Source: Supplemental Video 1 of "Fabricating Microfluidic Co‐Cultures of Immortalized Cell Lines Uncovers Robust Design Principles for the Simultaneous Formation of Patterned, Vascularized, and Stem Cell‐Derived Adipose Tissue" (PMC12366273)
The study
The authors co-culture two hTERT-immortalised human cell lines, aortic endothelial cells carrying GFP (GFP-hAECs) and adipose-derived mesenchymal stem cells (hAD-MSCs), to find culture conditions for engineering blood-vessel and fat tissue in vitro.

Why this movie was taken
It belongs to the first, 2D part of the work, in which the seeding ratio of the two cell types was varied. Cells were seeded together on uncoated tissue culture plastic in 96-well plates at 187,500 total cells per cm², in complete vascular cell medium. Green is GFP, so only the endothelial cells are labelled; the stem cells are present but carry no label. Five panels give the endothelial:stem cell ratio: top row 2:1, 1:1, 1:2; bottom row 1:5, 1:10; the sixth, black panel holds the clock and scale bar. In-incubator widefield fluorescence, 4X objective, one image every 20 min; the clock runs from 2 h to 161 h 20 min. Scale bar 1000 µm.

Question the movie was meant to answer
How does the arrangement of the endothelial cells change over about a week, and does it depend on the seeding ratio?

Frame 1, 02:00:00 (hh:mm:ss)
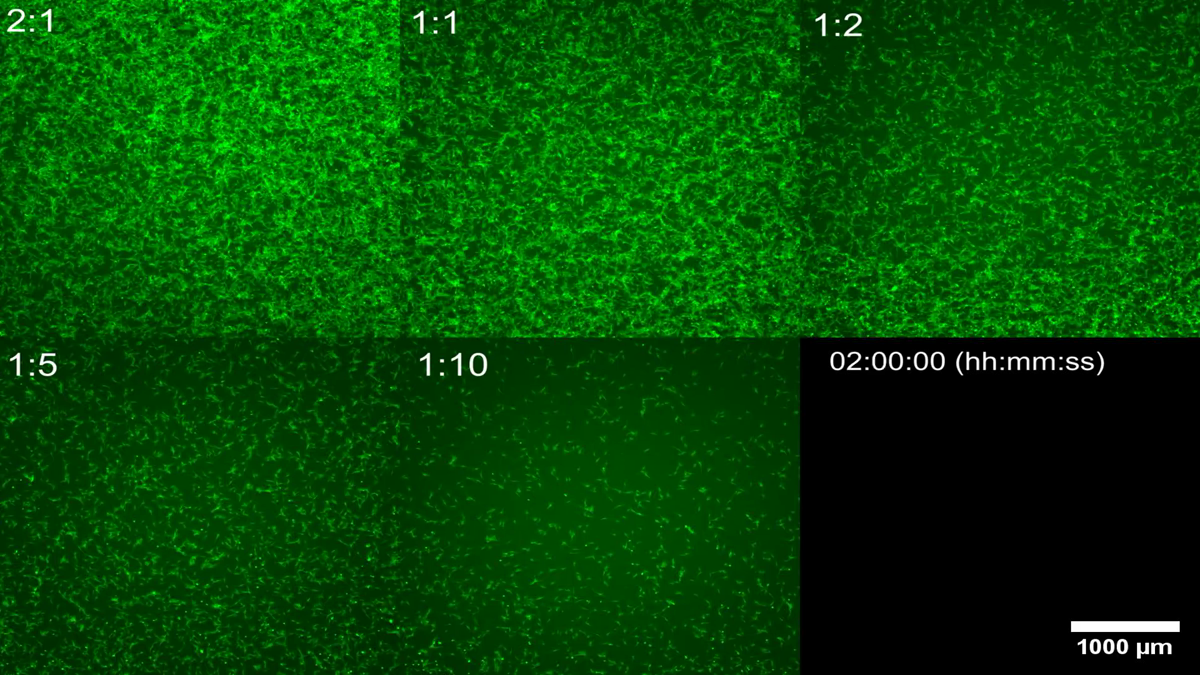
Two human cell types share each well: aortic endothelial cells, which carry GFP, and unlabelled adipose-derived mesenchymal stem cells. Total density is fixed, so the dark spaces between GFP cells are probably largely occupied by stem cells, and lowering the ratio swaps endothelial neighbours for stromal ones, from about 125,000 endothelial cells per cm² at 2:1 to about 17,000 at 1:10.

Endothelial cells alone usually form a cobblestone sheet held together by VE-cadherin junctions. In other co-cultures, stromal cells supply matrix and factors such as VEGF and HGF and can behave like pericytes, and endothelial cells then gather into cords. With no coating on the plastic, any such scaffold must come from the cells themselves or from adsorbed medium proteins. The experiment asks whether endothelial cells can find each other and organise, and how many they need.

At 2 h they have attached and many have already begun to spread, appearing as short spindles rather than round, freshly settled cells. At 2:1 and 1:1 they touch or overlap in a dense, irregular mesh, which reflects crowding rather than an organised network. At 1:5 and 1:10 most lie singly or in small groups, with no obvious common alignment. Density also varies within wells, probably from uneven settling, so local contact differs even at one ratio.

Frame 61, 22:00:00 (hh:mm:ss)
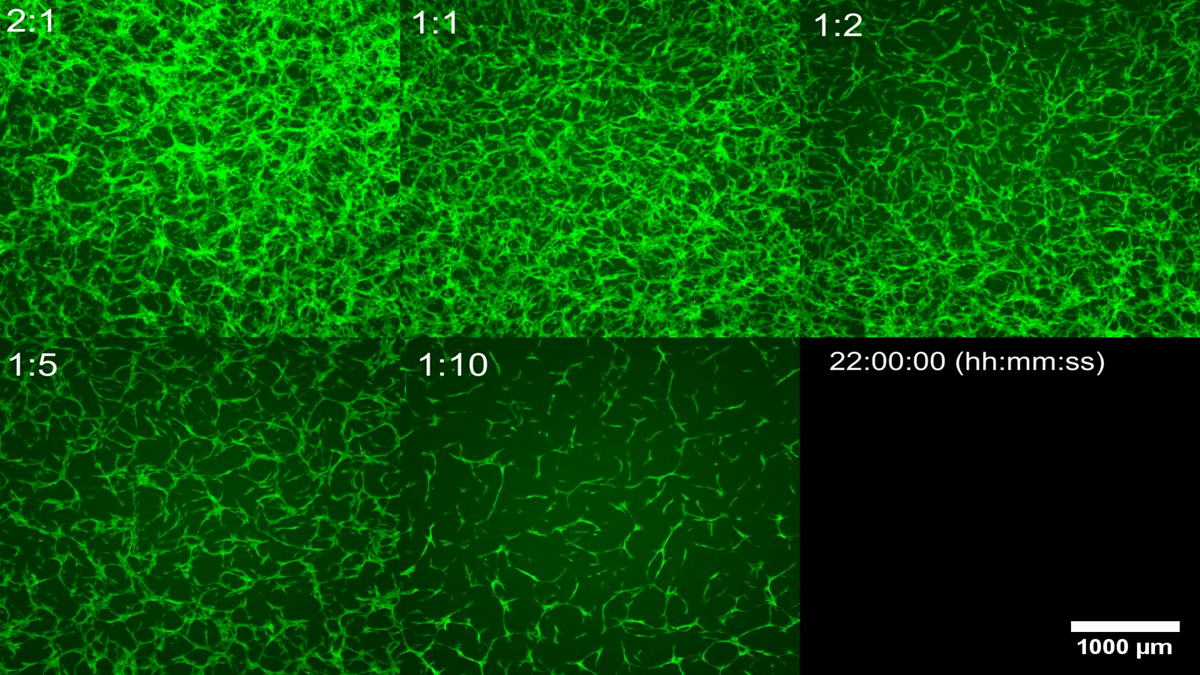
Endothelial cells are gathering into branching cords at every ratio, so they can organise on bare plastic within a day. They first lengthen, through about 9 h. By 12 h many have joined neighbours in short chains, and from 15 to 22 h the chains thicken and close into loops while endothelial-free gaps open, even in the crowded 2:1 well. Rearrangement is more likely than growth to explain this, since 20 h allows roughly one division. The cells probably follow VEGF or matrix tracks, grip one another through VE-cadherin and contract, while stem cells occupy the gaps. Sorting by unequal adhesion could look similar. Brighter GFP may reflect cells stacking in cords as well as accumulating protein.

Ratio sets connectivity: 2:1 makes thick, crowded cords, 1:5 a slender, open network with loops a few hundred micrometres across, and 1:10 mostly separate segments, linking where cells lie denser. Contact range therefore seems limiting. Lumens cannot be judged at this resolution.

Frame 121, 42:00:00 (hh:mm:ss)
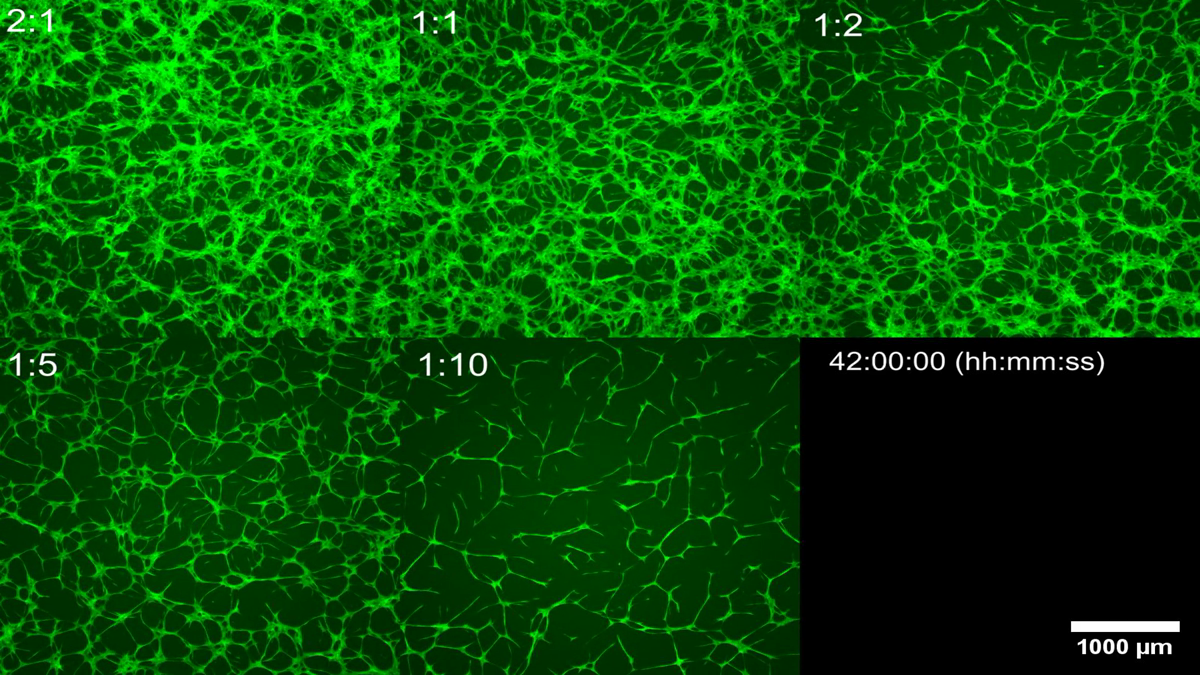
The endothelial cells are now remodelling cords they have already made. Neighbouring strands merge, short spurs disappear and small meshes give way to rounder, clearer loops. In the crowded 2:1 and 1:1 wells, the tangle of 22 h opens into distinct holes bordered by thick cords. At 1:5, slender cords span compact, GFP-rich nodes where several meet. The opening is still under way: many nodes can be followed from about 33 h, but typical holes at 2:1 and 1:1 enlarge by roughly half between 32 and 42 h, while total cord length falls at 1:2 and 1:5 as fine strands are lost.

Taut cords and dense nodes suggest that actomyosin tension, passed through VE-cadherin junctions, draws cells together. Unlabelled stem cells spreading or dividing in the gaps could also round the loops. Some endothelial loss, or slow exhaustion of growth factors in the medium, cannot be excluded.

At 1:10, segments lengthen and some join, but many ends stay free. Contact range therefore still limits connection, though extra time partly overcomes it. At 1:2, the sparser region is less closed than the denser one, so local density matters as well as the nominal ratio.

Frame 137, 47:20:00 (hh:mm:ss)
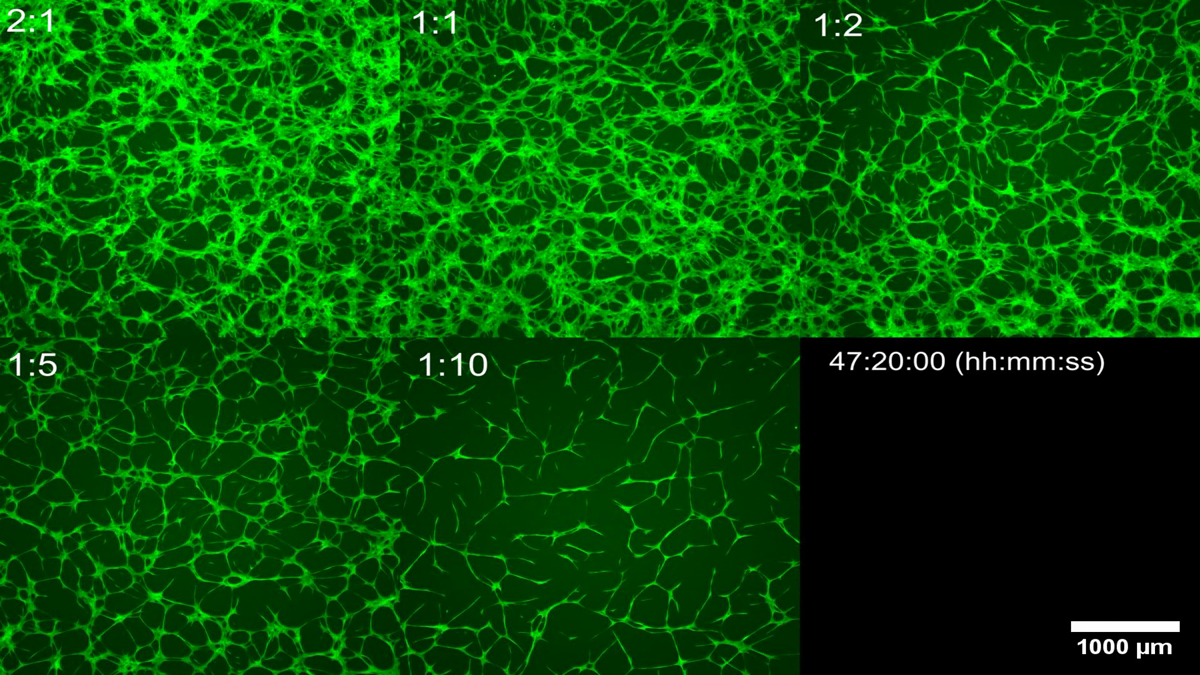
The endothelial networks are now mostly holding their form and coarsening slowly. In the 2:1 and 1:1 wells, some gaps widen and the strands around them draw into cleaner borders, while the large star-shaped nodes stay in place. At 1:2 and 1:5, most loops can still be recognised after five hours, with only local shifts and thinning of fine strands.

This persistence suggests that pull along the cords is nearly balanced by junctions between endothelial cells and by anchorage to plastic, matrix or stem cells. Where strands pull unequally, a weak one would give way and two meshes would become one. Stem cells filling the gaps could also stop strands from crossing them, but they are unlabelled, so the two explanations cannot be separated here.

At 1:10, most segments keep their positions and free ends, with little new linking. Extra time is therefore closing these gaps less readily than the earlier joining suggested, consistent with too few endothelial cells within reach.

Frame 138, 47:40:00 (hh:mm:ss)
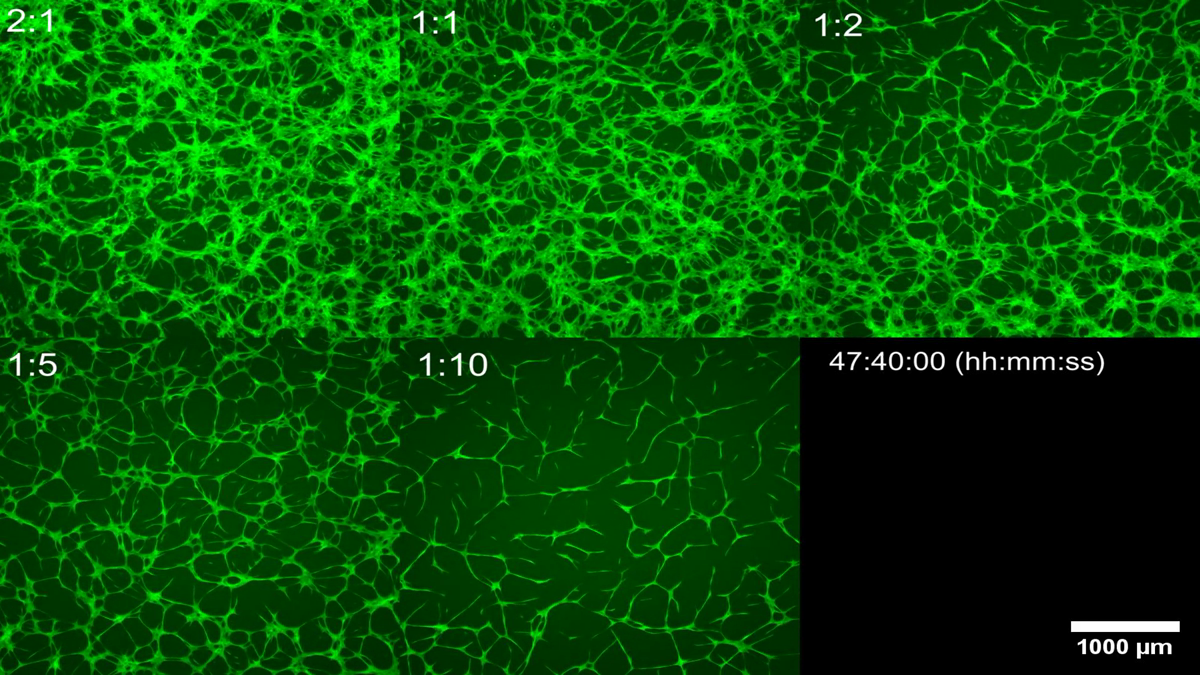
The endothelial networks did not reorganise in these 20 minutes, but the cultures were probably disturbed. The fields at 2:1, 1:2 and 1:5 jump together by about 10 µm as rigid images, and overall fluorescence, including the endothelial-free background, steps up in every well. That pattern suggests handling of the plate, perhaps a medium change, rather than cell movement.

Once the jump is allowed for, the same nodes, loops and cords persist at every ratio, and at 1:10 the same segments keep their free ends. Endothelial cells in other cultures typically crawl at roughly 10 to 30 µm per hour, so any real movement in 20 minutes would be hard to resolve at this scale.

The interval does say something about tension. A cord under strong pull that lost its junction or anchorage would probably recoil within minutes, and no obvious recoil appears despite the disturbance. That fits the near-balance of pull and attachment proposed earlier, though one short interval is weak evidence. If the medium was refreshed, the cells also have a new supply of growth factors and serum, whose effects would take hours to show.

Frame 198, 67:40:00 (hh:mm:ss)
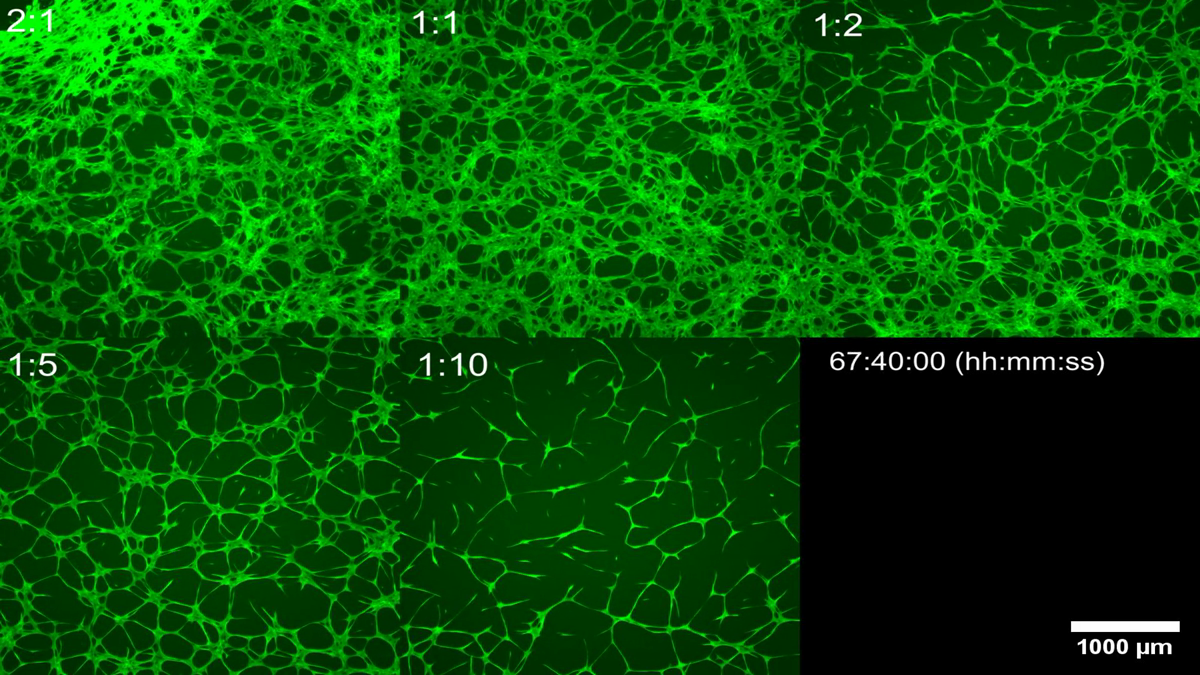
Part of the crowded 2:1 cell layer has let go of the plastic at its margin and sprung inward. Endothelial cells in one corner pack slowly up to 65:20; then, by 65:40, a free edge stands inside the field with bare plastic behind it, exposed for nearly 300 µm along the field border, and a dense GFP mass with aligned strands lies beside it. One 20-minute interval is too fast for division or crawling, so the layer probably recoiled as a unit under stored actomyosin tension. The other wells show no jolt then, so the trigger was probably internal. Stem cells probably pull too, but are unlabelled. The mass has compacted only slowly since, so the rest still holds.

Elsewhere the networks are filling in rather than only coarsening. From about 48 to 60 h, endothelial cells at 2:1 and 1:1 spread into broad, perforated patches, and between 47 and 67 h total cord length rises by about a fifth at 1:2 and a tenth at 1:5. The rise begins after the disturbance at 47:40, so refreshed medium is a likely cause. At 1:5, taut cords join compact nodes around cleaner polygons; at 1:2, even the sparser region closes into larger loops. At 1:10, a few loops close but total cord length hardly changes, so too few neighbours still limits growth.

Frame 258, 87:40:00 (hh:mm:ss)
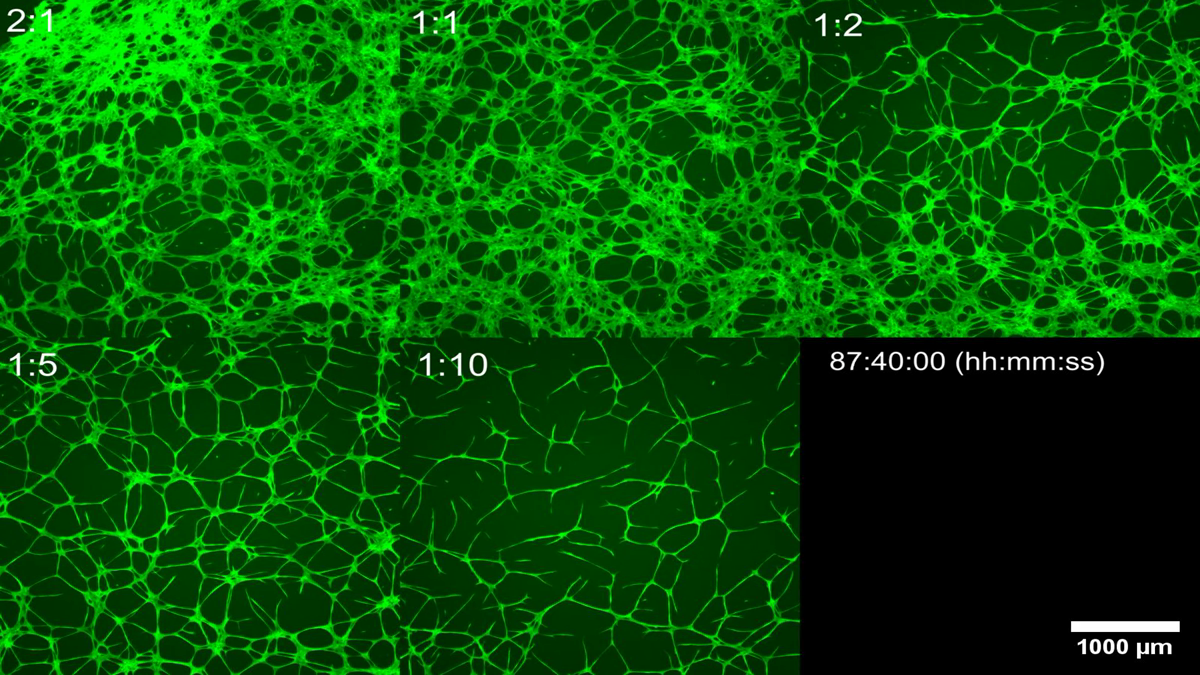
The endothelial networks keep their layout while coarsening resumes, and the partly released 2:1 layer is held but still slipping. Its dense mass stays in its corner, yet the free edge creeps inward and the bare plastic behind it roughly doubles to about 0.08 mm². Small gaps open along the inner side of the mass and its strands sharpen. The remaining attachments therefore resist the pull without fully stopping it, and local tension is reshaping the mass into mesh.

Elsewhere at 2:1 and 1:1, crowded patches open into clearer loops, and strands crossing some large gaps thin or disappear, leaving short endothelial remnants inside. At 1:2 nodes become more compact and total cord length falls by about a tenth, undoing part of the recent filling-in; at 1:5 length peaks near 77 h and then also declines. This is expected if cells draw into junctions under sustained actomyosin pull, perhaps as growth factors are used up. Unlabelled stem cells may help by anchoring cords or filling gaps.

At 1:10 the trend is opposite. Slender segments lengthen and join, total cord length grows by about a fifth, and the largest connected piece rises from roughly a third to two thirds of the labelled area. Many ends remain free, but time is now partly compensating for scarce endothelial neighbours.

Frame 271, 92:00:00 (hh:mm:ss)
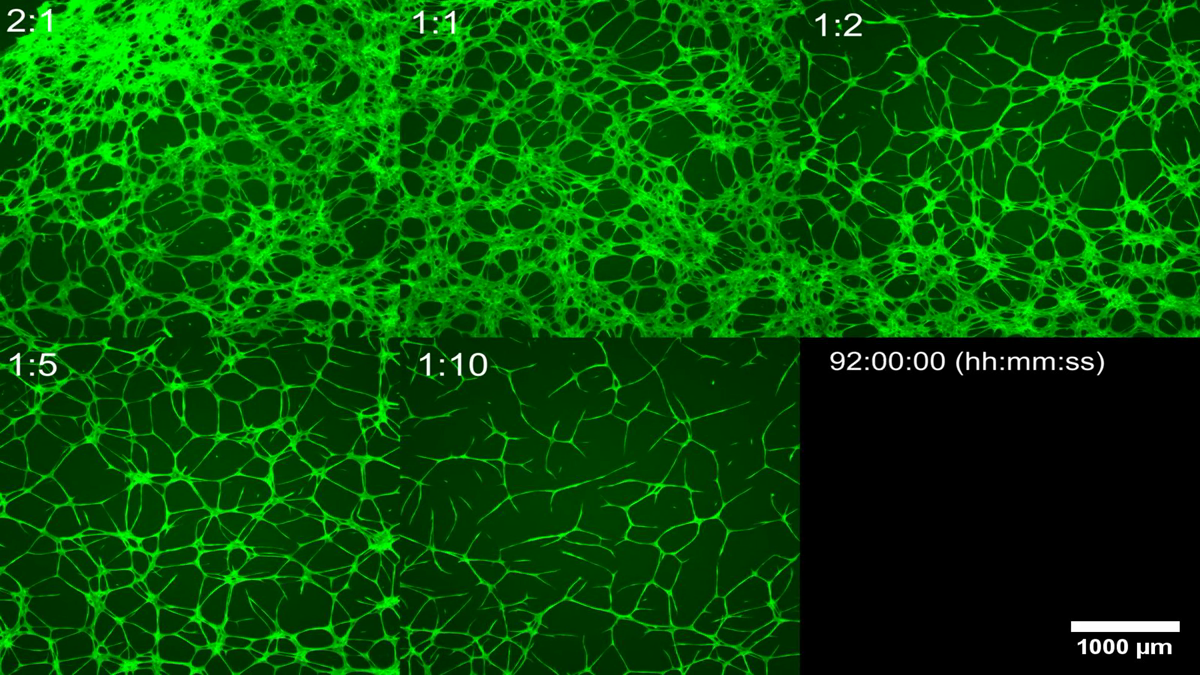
The endothelial networks have nearly settled, and the clearest movement is at the released margin of the 2:1 layer. Its free edge keeps creeping inward, so the bare plastic behind it grows by about a quarter in four hours, while the dense mass beside it keeps its place and small gaps along its inner side sharpen. The thin partitions between the large loops further in remain intact, and the spurs and short endothelial remnants inside those loops keep their positions. Slow creep with little change elsewhere suggests that pull is being resisted by attachments that give way gradually at the edge, as expected if the margin carries the greatest load. Unlabelled stem cells at the edge could be pulling or yielding too.

At 1:2 and 1:5, the same nodes and polygons persist through four hours, so their junctions and anchorage probably still balance the pull along the cords. At 1:10, segments shift only slightly, with a small further gain in length, and many ends remain free. Stability therefore does not require a closed network: isolated endothelial segments also hold their elongated form, perhaps supported by surrounding stem cells or their matrix.

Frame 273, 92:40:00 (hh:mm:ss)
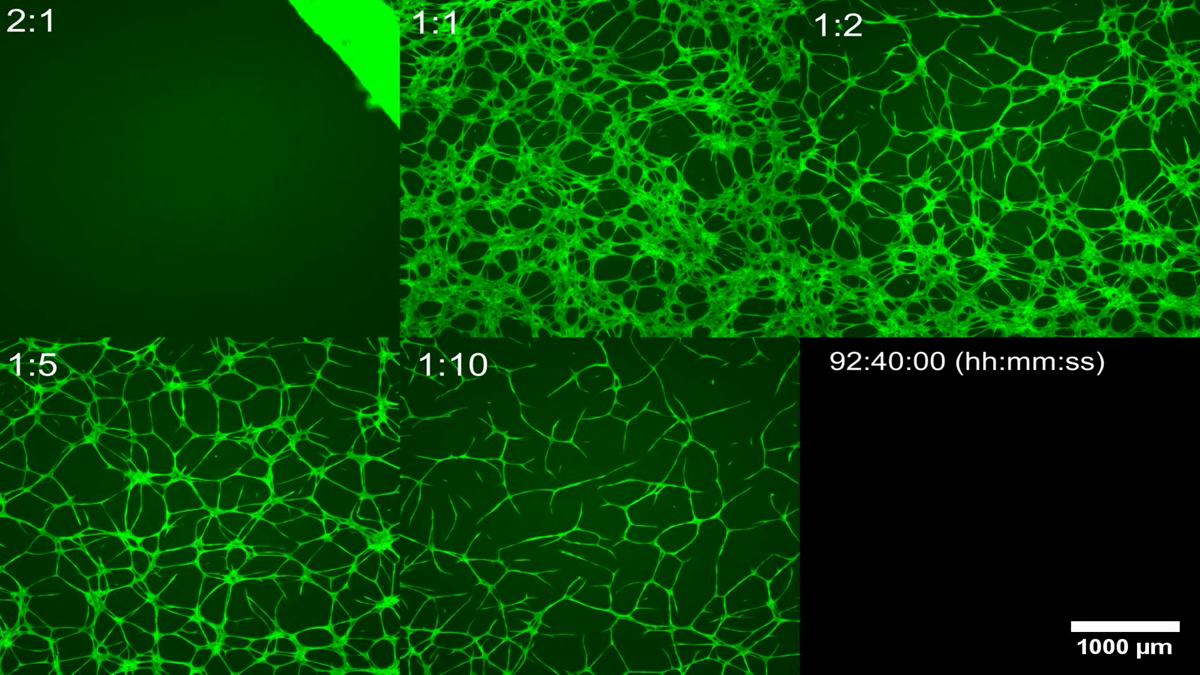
The whole visible 2:1 cell layer has torn free of the plastic and collapsed within one 20-minute interval. Its network is intact at 92:20, but by 92:40 only a dense, smooth-edged GFP mass remains in view, at the corner across from the margin that had already let go.

This is far too fast for crawling or death of individual cells. Stored actomyosin tension probably exceeded adhesion to the uncoated plastic, so the sheet recoiled and folded, stacking its GFP cells. Released stem-cell sheets behave similarly, shrinking about 2.4-fold in diameter (PMC8046983). Almost no endothelial cells stay behind, so their links to each other, and probably to stem cells and shared matrix, outlasted those to the plastic. Stem cells presumably left too, but are unlabelled.

The collapse follows a plate-wide disturbance. At 92:20 the fields at 2:1, 1:2 and 1:5 jump together by roughly 15 to 20 µm, then 1:2 and 1:5 largely return by 92:40, with small brightness steps, as at 47:40. Handling or a medium change, with its fluid flow, therefore probably triggered release. The other four networks stayed attached through it, so the 2:1 layer was the vulnerable one: it already had a free, creeping edge. Endothelial crowding may favour such weakness, but this is one well.

